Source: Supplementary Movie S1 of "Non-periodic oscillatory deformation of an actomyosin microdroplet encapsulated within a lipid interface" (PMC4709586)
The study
The authors enclose an actin- and myosin II-rich protein fraction from Amoeba proteus in cell-sized water-in-oil droplets and study how the proteins and the lipid-coated surface of the droplet affect each other. There are no living cells. The droplet surface is a monolayer of the positively charged lipid DOTAP, meant to attract the negatively charged actin. The paper's standard mix is about 3 mg/ml actin and 6 mg/ml myosin, with ATP (about 1.8 mM), in mineral oil at room temperature.

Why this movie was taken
It is the basic transmitted-light record of one droplet, corresponding to Figure 1C. It is a single grey-scale panel with no fluorescent marker; the oil/water interface gives the highest contrast. Objects outside the main droplet are not identified. Scale bar 50 µm. The supplement says 4× real time; no clock is printed, and the time after preparation at which the file starts, and whether it is continuous, are unsure.

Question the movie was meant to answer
Does the droplet's interface change shape over time, and if so where and how?

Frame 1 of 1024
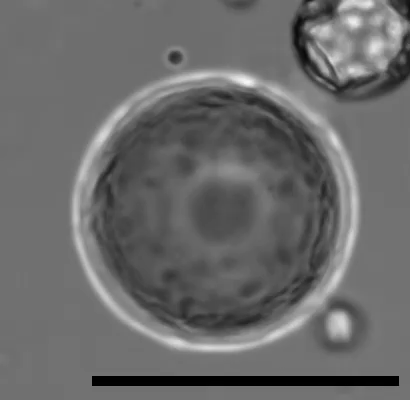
This is a stripped-down, cell-free model of an amoeba's cortex: actin and myosin II from Amoeba proteus sealed in a water droplet about 46 µm across, with oil outside and a DOTAP monolayer between. In living amoebae, bipolar myosin II filaments use ATP to slide actin filaments past one another, so a connected network contracts and tensions the cell surface. Here the positively charged lipid headgroups should hold negatively charged actin against the interface, giving the motors something to pull on. Interfacial tension opposes them, favouring a sphere. The experiment asks whether contraction can overcome that resistance and deform the boundary, without a membrane skeleton or cell signalling.

At this moment tension largely sets the shape: the outline is nearly circular, with at most slight local unevenness. The interior is already not uniform. Dark, wrinkled, strand-like texture follows the inside of the rim around most of the circumference, probably an actomyosin-rich layer or small folds of the interface, though refraction at the edge could exaggerate it. Blurred spots farther in may be protein clumps or surface features out of focus. The round central zone, about 11 µm wide, could be a contracted aggregate or a lens effect of the droplet. One frame cannot show whether anything is contracting.

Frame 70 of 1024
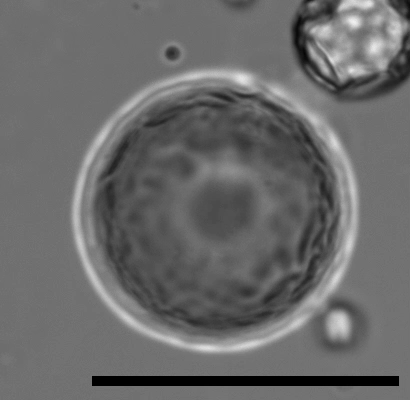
The material lining the interface is reorganising while the droplet as a whole holds its size and nearly round shape. Along the shoulder between the small free particle and the droplet's left flank, faint, diffuse texture gradually gathers into longer, darker strands separated by narrow pale breaks. This becomes clear around the middle of the interval and then persists. On the side near the small bright object, the wrinkles also coarsen into deeper, slanted folds.

Myosin is probably drawing actin into denser bundles or buckling a surface-bound layer, though this unlabelled view cannot separate protein bundles from folds of the interface itself. A focus shift alone fits poorly: some inner spots fade while others stay, and neighbouring objects look much the same.

At that same shoulder the outline becomes faintly flattened and uneven, perhaps the first sign of local pulling, but interfacial tension still dominates. The central zone barely changes, so it gives no sign of material being gathered inward.

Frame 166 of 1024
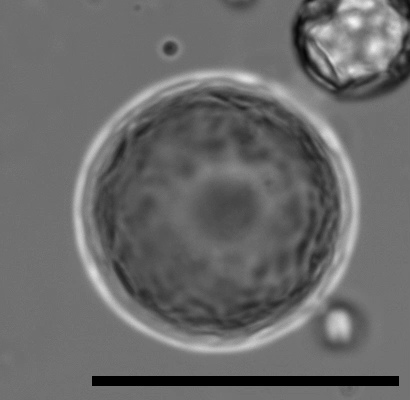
The interface layer keeps remodelling, but the folds form and relax locally instead of building steadily into one deformation. On the left shoulder, the strand does not just persist: about a third of the way through it compacts into a thick, very dark crescent bounded by a sharp pale line, holds that form past mid-interval, then shortens and softens near its end. The coarse slanted folds facing the small bright object also break into finer texture, while a new straight, dark strand appears on the lower left flank. Between the underside and the small bright object, the outline kinks slightly inward around mid-interval and recovers, so even early deformations can relax.

Between the central zone and the rim, diffuse material sharpens into an angular patch that lasts, fading slightly at the end. It could be a condensing actomyosin clump or an out-of-focus fold on the droplet's upper or lower surface.

Myosin probably tensions patches of the network until bundles slip, detach or rearrange, and pulling shifts elsewhere. Simple rolling of the droplet fits less well, because neighbouring regions change in different ways. The deformations stay shallow, and the droplet keeps its size, so interfacial tension still restores near-roundness.

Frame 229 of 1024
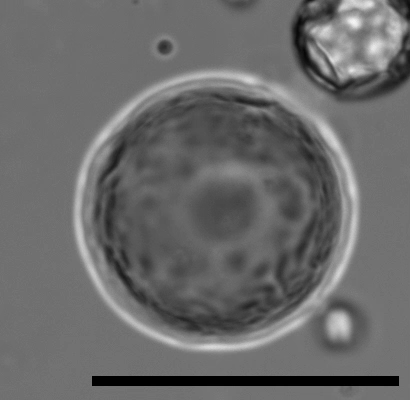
The surface layer is now bending the interface more clearly, and the dents coincide with strong strands beneath it. Facing the large neighbouring droplet, a long dark strand appears late in the interval and strengthens beneath a stretch of outline that flattens into a shallow dent. The left shoulder also rebuilds a thick strand as its edge straightens and meets the flank at a blunt corner. This supports local inward pulling by actomyosin bundles attached to the lipid, probably through actin's charge, though a bent interface could itself refract light into a dark line.

Along the left flank, diffuse texture condenses from mid-interval into a broken chain of strands running toward the earlier lower-left strand, perhaps neighbouring bundles linking up. A branched fold also forms near the small bright object and persists.

The angular patch beside the central zone disperses as a compact spot sharpens on its opposite side, so clumping remains local. The central zone barely changes, and interfacial tension still limits the dents to shallow ones.

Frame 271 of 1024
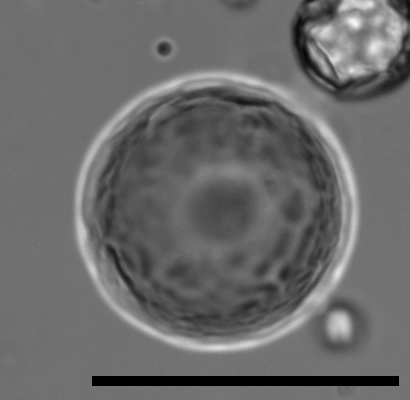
Contraction appears to be shifting around the surface layer, with one site tightening as another lets go. On the lower-left flank, the broken chain of strands consolidates by mid-interval into one sharp, continuous strand, then thins without breaking. The outline beside it straightens, and a small notch forms late near the strand's upper end. This order fits neighbouring bundles linking up under myosin tension before the interface yields, although a growing fold could look the same.

Meanwhile the thick strand on the left shoulder fades and fragments, and its edge rounds again, as expected if bundles slip or detach and interfacial tension restores the curve. The strand and dent facing the large neighbouring droplet persist, so lifetimes differ between sites. A new pale-edged crease also appears late above the left shoulder.

Deeper in, the compact spot beside the central zone fades while a patch nearer the lower-left strand darkens. The central zone and overall size stay nearly constant, so there is still no sign of global contraction.

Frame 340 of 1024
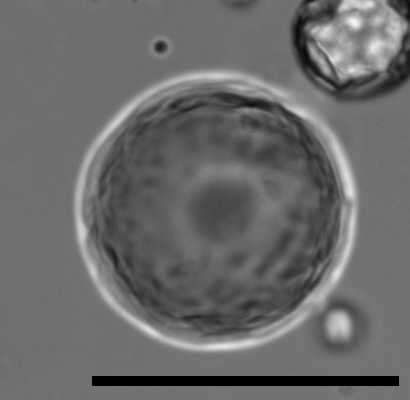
The surface layer is now pulling on several parts of the interface at once, so the droplet is becoming slightly faceted at nearly constant size. Facing the large neighbour, the strand thickens and spreads along the rim while the shallow dent becomes clearly concave, consistent with bundles there recruiting more actomyosin and winning locally against interfacial tension. Late in the interval, the left shoulder straightens again into a facet ending at a blunt corner, and a small notch appears on the opposite flank.

Visible strands and deformation are not tightly matched, however. The pale-edged crease above the left shoulder gains a dark strand mid-interval, but this breaks up before the edge is flattest; the lower-left strand shortens and thins while its notch and flattening remain. Tension may therefore be spread through a finer, connected layer, with strands marking only its densest or most folded parts.

Deeper in, two neighbouring spots lengthen and merge into a slanted band, while the central zone stays unchanged.

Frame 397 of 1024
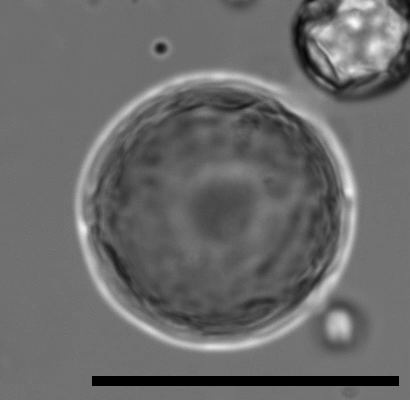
The surface layer is redistributing its contraction again, and where it faces the large neighbour it now seems to fold or lift off the interface. There the thick strand opens by mid-interval into a lens-shaped patch with a sharp, scalloped inner edge, which persists while the dent stays. Myosin could be pulling a sheet partly free of the lipid, or the tensioned layer could be buckling; a tilted fold of the interface would look similar.

The left shoulder's facet rounds up again, as expected if local pull slackens and interfacial tension restores the curve. The lower-left strand thickens late into a longer, continuous line beside its persistent notch, so a thinned site can rebuild, perhaps by recruiting nearby actomyosin. A looped fold also forms late near the small bright object.

The slanted band deeper in fades into a thinner arc, so that merger was temporary. The central zone barely changes, and the droplet keeps its size: forces still turn over locally, without global contraction.

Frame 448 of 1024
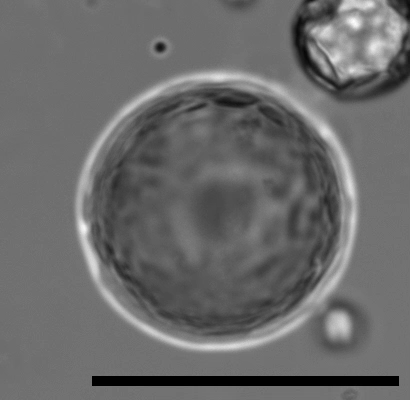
The surface layer lets go at several sites while tightening at others. Where it faces the large neighbour, the concave dent fills back early, leaving only a blunt corner farther toward the right flank. The lens-shaped patch there closes into a compact, very dark lens by mid-interval, and a second lens opens beside it late, separated by a pale gap. Condensation of this layer therefore does not require a deepening dent. Myosin may be compacting a sheet that has lost part of its grip on the lipid, letting interfacial tension restore the curve, although buckled folds could look the same.

On the lower left, the continuous strand breaks into fine texture, yet the interface bends further: its notch deepens to roughly half a micrometre around mid-interval and broadens downward into a second small corner. This is stronger evidence that tension is carried by finer, less visible material. The right-flank notch and the looped fold both fade.

Deeper in, the arc breaks up and neighbouring spots form a ring-like patch. The central zone becomes slightly more angular but does not shrink, and droplet size holds, so remodelling remains local.

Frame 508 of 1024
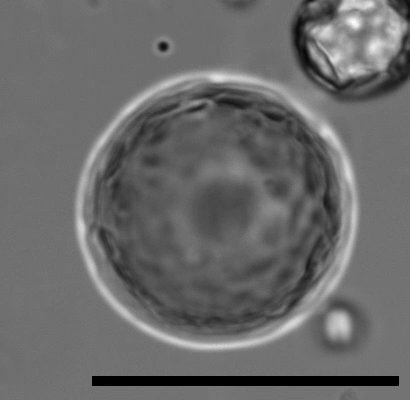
The surface layer on the left flank is condensing while losing its hold on the interface. The lower-left notch, which had outlasted its strand, fades by about mid-interval and the outline rounds out. Only afterwards does the strand beside it sharpen into a dark, blunt-ended piece set slightly inward, with a widened pale gap beneath the rim. Actomyosin there has probably slipped or detached from the lipid, so myosin compacts the freed network while interfacial tension restores the curve; a fold moving into focus is an alternative. Above it, diffuse texture on the left shoulder gathers from mid-interval into a thick strand, and the edge flattens slightly, suggesting firmer attachment.

Facing the large neighbour, both lenses narrow into dark strands while the blunt corner stays. New strands also thicken late along the right flank and toward the small bright object.

Deeper in, the ring-like patch breaks up and a spot nearby darkens. The central zone rounds again without shrinking, so its earlier angularity was temporary.

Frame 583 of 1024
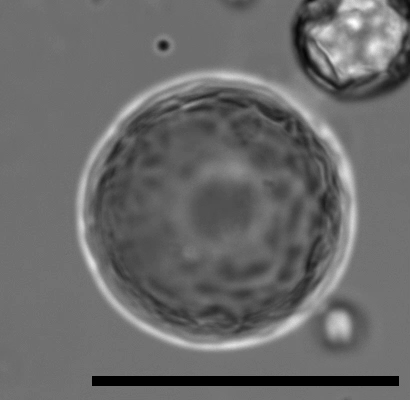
The left half of the surface layer builds up tension-bearing strands and then loses them one after another. The left-shoulder strand is darkest before mid-interval and weakens first. A new, kinked strand has meanwhile assembled along the underside; it holds past mid-interval and then breaks. The lower-left strand keeps sharpening while those two let go, is darkest last, and then dissolves abruptly. This order would fit a mechanically connected network, where one bundle slipping hands its load to a neighbour that tightens until it slips too, although independent turnover or a slight tilt of this region could also produce it.

On the lower left, wrinkled material again fills the pale gap beneath the rim, and a shallow corner appears in the outline as the strand dissolves. The layer has perhaps regained its grip there, further evidence that fine material can bend the interface. The underside strand leaves a looped fold.

Facing the large neighbour, the dark strands thin, then a sharp-edged lens re-forms late beside the persistent corner, so this site reloads while others release. Deeper spots near the small bright object gather into short bars. The central zone and droplet size hold: still no global contraction.

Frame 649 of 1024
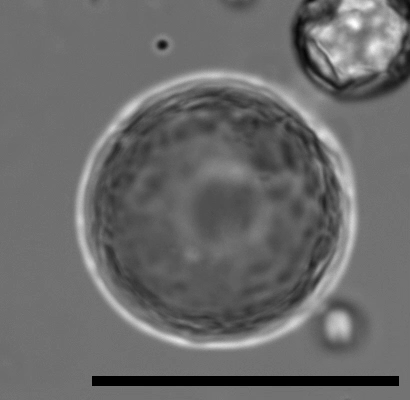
The surface layer swaps sites again: where it faces the large neighbour, it releases one compacted fold and tightens closer to the rim. The sharp-edged lens breaks up by about mid-interval, then strands beside the persistent corner darken and extend toward the right flank, where a thin crease now runs out to the rim. Material freed from the lens may have been pulled back into tensioned bundles there, though folds simply reorienting would look similar.

On the underside, the looped fold dissolves early and a shallow corner then appears in the nearby outline and stays, again suggesting that fine material transmits force. On the lower left, strand and dent first grow together: the corner deepens to about a third of a micrometre past mid-interval as a strand rebuilds beside it, set inward. Only late does the corner soften, while the strand reaches its darkest. Bundling can therefore begin while the layer still holds the interface, and continue as its grip weakens.

Deeper in, the bars near the small bright object fade while a patch between the central zone and the large neighbour darkens. The central zone and droplet size hold, so contraction is still local, turning over without accumulating.

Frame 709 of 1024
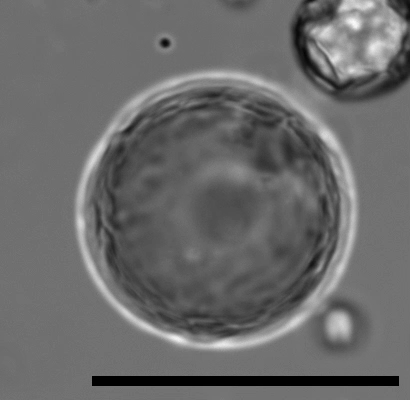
The surface layer now tightens along the left flank and underside while its deeper material gathers unevenly. On the left flank, fine texture condenses from about mid-interval into sharp strands that end in a branched junction with the lower-left strand, as if myosin were linking separate bundles into one network. The left shoulder builds a dark strand a little earlier, and its edge flattens and becomes slightly notched.

On the underside, the earlier shallow corner becomes a small dent between two blunt corners late on, as wrinkled strands thicken just inside it. This supports attached actomyosin pulling the interface inward, although a dent could itself create such folds.

Facing the large neighbour, the strand beside the persistent corner thins while material just inward darkens, and the patch nearer the central zone becomes more angular. Adjacent spots toward the right flank fade, so material may be drawn into that patch, or a tilting fold may look the same. The central zone loses contrast without shrinking and droplet size holds, so contraction is still local.

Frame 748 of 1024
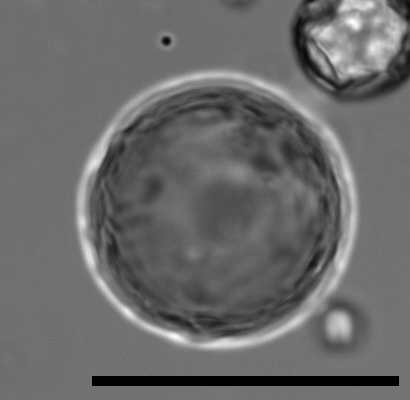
The surface layer is extending its pull down the left flank, and the interface yields beside it. Below the left shoulder, wrinkled texture darkens and packs against the rim from about mid-interval; the outline there then straightens, and by the end a shallow notch has formed, with another blunt corner lower on the flank. The branched junction persists, its strands fanning inward, so the network linked there is probably holding tension and sharing it between attachment sites. Folding caused by the dent itself remains possible. On the underside the dent also lasts, as a dark strand thickens beside its left corner.

Deeper in, diffuse texture between the left flank and the central zone condenses steadily into one compact, dark spot while fainter neighbours fade. This suggests myosin gathering a loose patch into a clump, or a fold deepening on the upper or lower surface. The angular patch facing the large neighbour shrinks meanwhile. The central zone and droplet size hold, so contraction stays local.

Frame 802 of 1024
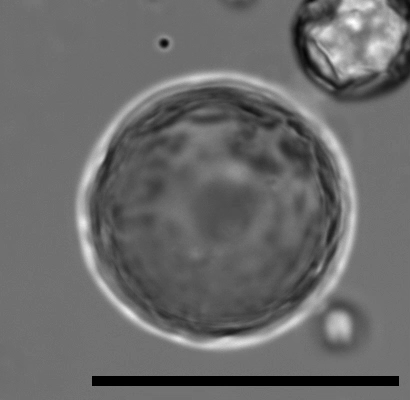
The surface layer pulls hardest at the left shoulder while it slackens on the underside and lower left. The shoulder notch deepens after mid-interval to roughly 0.9 µm, with dark material packed directly beneath it, whereas the branched strands just below soften and, on the lower left, dissolve into fine texture. The linked network there has probably lost its coarse bundles, yet a shallow corner remains in the flank outline, so its fine material may not have let go completely. The underside dent beside the thinning strand smooths out.

Facing the neighbour, loose texture gathers late into a large, dark patch separated from the rim strands by a sharp pale line. Myosin may be compacting a sheet partly freed from the lipid, although a deepening fold could look the same. On the right flank, a small corner appears mid-interval and smooths out before strands there thicken, so pull and visible bundling again separate in time.

The compact spot left of the central zone loosens as new patches form toward the shoulder; its clumping was reversible. The central zone and droplet size hold.

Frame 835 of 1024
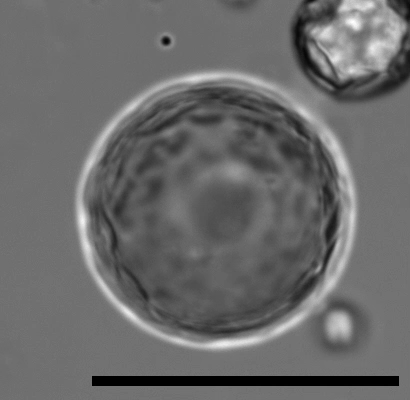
The surface layer on the left side loses its strongest grip and then condenses inward. The shoulder notch holds until past mid-interval, then rounds out quickly as the dark material packed beneath it loosens into fine, slanted strands set back from the rim. Only after that do two sharp strands form just below, on the lower left, with a widened pale gap outside them. This resembles the order seen earlier on this flank: attachment probably fails, interfacial tension restores the curve, and myosin compacts the freed network, although a tilting fold could look similar. The release is not complete, because a small corner between shoulder and lower left deepens as the upper strand sharpens beside it. The rest of the underside dent smooths out as its strand fades.

Deeper in, patches toward the left shoulder darken steadily and lengthen into curved bars, perhaps gathering some of the released material. Facing the large neighbour, the dark patch and its pale border soften, while strands on the right flank thicken into a dark, lens-like piece. The droplet ends rounder but no smaller, and the central zone holds, so condensation strengthens here while surface deformation weakens.

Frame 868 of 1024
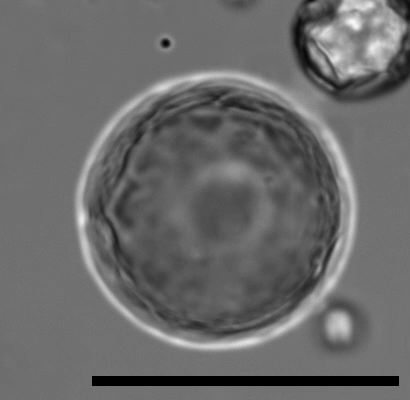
The surface layer at the left shoulder is condensing into one long bundle set inward from the interface. The fine, slanted strands left after the notch was lost draw together from about mid-interval into a sharp, dark strand that runs down toward the left flank, while a shallow corner in the adjacent outline smooths out. Myosin is probably linking and compacting network that has lost much of its grip on the lipid, so interfacial tension keeps the edge round; a deepening fold could look the same.

Just inside this strand, one curved bar darkens into a bent shape following its pale margin, while bars closer to the central zone fade, so the deeper material may be joining the surface network rather than gathering centrally.

On the lower left, the upper strand persists and thickens, but the lower one breaks into fine texture. The right-flank lens also thins and disperses. Between the shoulder and the large neighbour, strands converge late into a branched junction. Central zone and droplet size hold.

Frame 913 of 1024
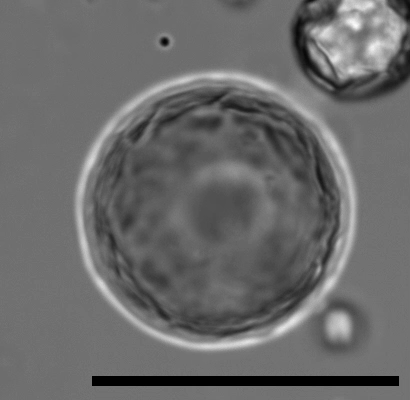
The long bundle at the left shoulder was short-lived: the network there releases and splits rather than tightening further. The strand holds for about a third of the interval, then breaks quickly. Its lower part unravels into fine texture that spreads back toward the rim, while its upper end shortens into a dark, wedge-like piece that lasts. Myosin had probably loaded the bundle until a crosslink or attachment slipped, leaving the still-anchored end to compact, though a fold opening along its length could look the same. The flank outline stays smoothly curved, so the loss relieves little visible deformation.

Just inside, the bent bar shrinks to one compact spot, which weakens my earlier suggestion that it was joining the surface network.

On the lower left, the upper strand thins while the one below it sharpens late. On the flank below the large neighbour, a strand also darkens late. The branched junction persists. The central zone and droplet size hold, so contraction remains local and reversible.

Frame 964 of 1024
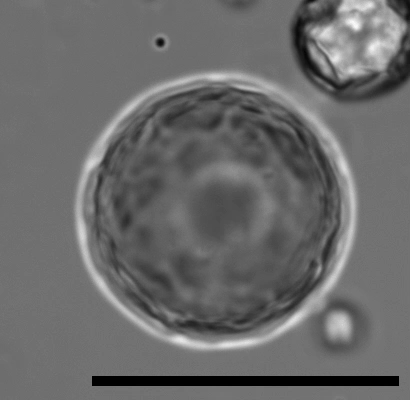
The surface layer regains its grip on the interface, and the droplet becomes slightly faceted again even as its most conspicuous bundles disappear. At the left shoulder, a shallow notch appears about a third of the way through and deepens to the end, with dark, fine material packed against the rim there and the edge above it straightening. The wedge-like piece nearby outlasts the notch's onset, then fades into finer texture. On the lower left, the sharp strand breaks up early, and only then does a blunt corner form at its underside end and persist.

Myosin in a finer, lipid-attached layer is therefore probably doing the pulling, with released bundles perhaps feeding material back into it. Slight tilting could dim a strand, but would not easily produce lasting corners at two separate sites.

The branched junction dissolves early, and a pale-edged crease later opens between it and the large neighbour. The right-flank strand also thins late. Deeper in, the compact spot persists while patches around it and below the central zone darken. The central zone and droplet size hold.

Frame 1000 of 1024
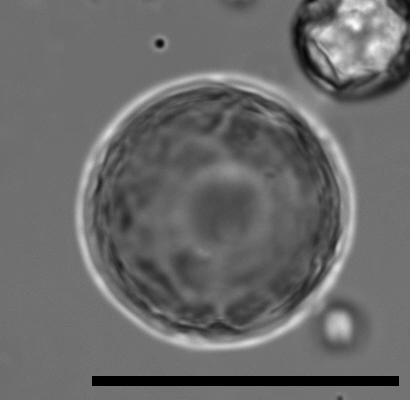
The surface layer tightens further at the left shoulder, then abruptly slackens there, while it condenses into separate patches farther in. The shoulder notch deepens to roughly 0.9 µm by about mid-interval, then rounds out within a short time as the dark material packed beneath it breaks into short, fine strands. Attached myosin probably pulled until its grip failed and interfacial tension restored the curve. No strong strand follows at that site, so loss of a notch need not lead to bundling. The blunt corner on the underside deepens past mid-interval and eases only partly, and the lower right flank, above the small bright object, flattens slightly after a strand beside it darkens and disperses: pull is still shifting around the rim.

On the underside, diffuse texture gathers from mid-interval into two dark patches with a pale cleft between them, ending in a sharp, peaked fold just inside the rim. A similar cleft lengthens near the large neighbour as the patch beside it darkens. Myosin may be drawing one sheet into neighbouring clumps and thinning the seam between them, though buckled folds could look the same.

Slanted bars on the lower left sharpen. The compact spot persists as a patch beside it fades late. The central zone and droplet size hold.

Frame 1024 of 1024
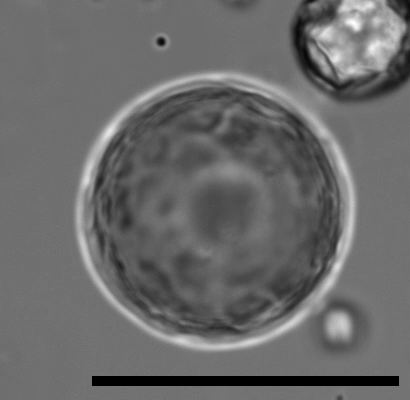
The surface layer ends the recording still remodelling: its folds loosen on the underside while new, small condensations form deeper in. On the underside, the peaked fold flattens steadily and the left of the two patches beside the cleft breaks into fine texture, so that division into neighbouring clumps did not last; the corner in the outline there is now faint. The long slanted bar on the lower left also fragments. Between the compact spot and the central zone, a small oval spot emerges from mid-interval and darkens as the diffuse patch above it becomes less coherent; myosin may be gathering loose network there, though a fold deepening on the upper or lower surface could look the same. At the left shoulder, dark texture packs closer to the rim, with at most a faint corner in the outline, and the slight flattening of the lower right flank stays.

Across the movie, the interface does change shape, through dents and corners, the deepest about 1 µm, that form and relax at shifting sites. Local actomyosin pull balanced by interfacial tension fits this best. The central zone holds, but the droplet ends about 2% narrower than it began, so slow water loss or a slight change of shape or focus could also leave spare surface layer to buckle. No contraction gathers material into one central mass.

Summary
Amoeba actin and myosin II, sealed in a DOTAP-coated droplet, appear to form a contractile layer beneath the interface. Positively charged lipid should anchor negatively charged actin, ATP-driven myosin pulls on it, and interfacial tension restores roundness. The paper's confocal movie of labelled actin, in a larger droplet, supports the layer: actin lines the rim, which bends into moving dents. There, actin also gathers into a large inner clump, which this droplet does not visibly do. In other droplets with lipid-bound actin, local contraction and clustering motions need ATP and active motors (PMC7349012). The file prints no clock, so times are frame numbers.

At frame 1 the droplet is nearly circular, with a wrinkled layer inside its rim. Strands coarsen by frame 70. A shallow dent facing the large neighbour becomes clearly concave by frame 340 and fills by about frame 405, leaving a blunt corner farther toward the right flank. A lower-left notch lasts from about frame 345 to 475. The left shoulder carries the deepest notches, about 0.9 µm, at frames 790–815 and again near 980; both vanish within about 20 frames. The outline is roundest near frame 887. Rim folds keep turning over to the end, and inner patches condense and disperse. The central zone (about 10 µm) barely changes; the droplet narrows by about 2%, from 46.6 to 45.7 µm, mostly between frames 200 and 420.

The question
Yes, the interface changes shape over time, irregularly rather than in a regular rhythm. It forms dents, notches, flattened facets and blunt corners, from a few tenths of a micrometre to about 1 µm deep, which appear and relax at changing sites: facing the large neighbour, on the left shoulder, on the lower-left flank, on the underside and, more weakly, on the right flank. Frames 340 (concave toward the neighbour), 420 (lower-left notch), 801 and 981 (shoulder notch) and 887 (roundest) show this best.

The movie answers whether and where clearly, but how only partly. Dents near dark strands suggest actomyosin pulling inward, yet without labels bundles cannot be separated from interface folds, the slight narrowing could itself make a stiff layer wrinkle, and no myosin-inhibited or ATP-free control is shown.

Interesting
1. On the left side, the outline twice rounds out before a strand sharpens farther inward: at the same lower-left site (notch lost by about frame 480, strand afterwards), and just below the shoulder (notch lost by 829, strands by 837). A third notch lost near frame 990 is followed by no strand, and at frames 600–640 strand and corner grow together. Actomyosin may detach from lipid and then compact, but not always. Confidence is moderate for the two orders, low for the cause. Labelled actin and lipid, imaged confocally with varied DOTAP content, would test it.

2. Three strands on the left half break up in sequence within about 40 frames: left shoulder (fading after frame 531), underside (about 557–567), then lower left, which sharpens until 567 before it goes. Load may pass from one bundle to the next through a connected network, although independent turnover or tilt could contribute. Confidence is high for the order, low for the cause. Laser-cutting one strand and tracking tightening or recoil of the others, with crosslinking varied, would test it.

3. Facing the large neighbour, the outline is deformed for much of the movie, but at two places about 6 µm apart: a dent until about frame 400, then a corner until about frame 730, outliving many strands. Fine attached material may hold tension there, or the neighbour may influence the site. Confidence is moderate for persistence, because the neighbour's halo blurs this edge, and low for either cause. Mapping dent lifetimes in isolated and paired droplets, with and without myosin inhibition, would distinguish these.

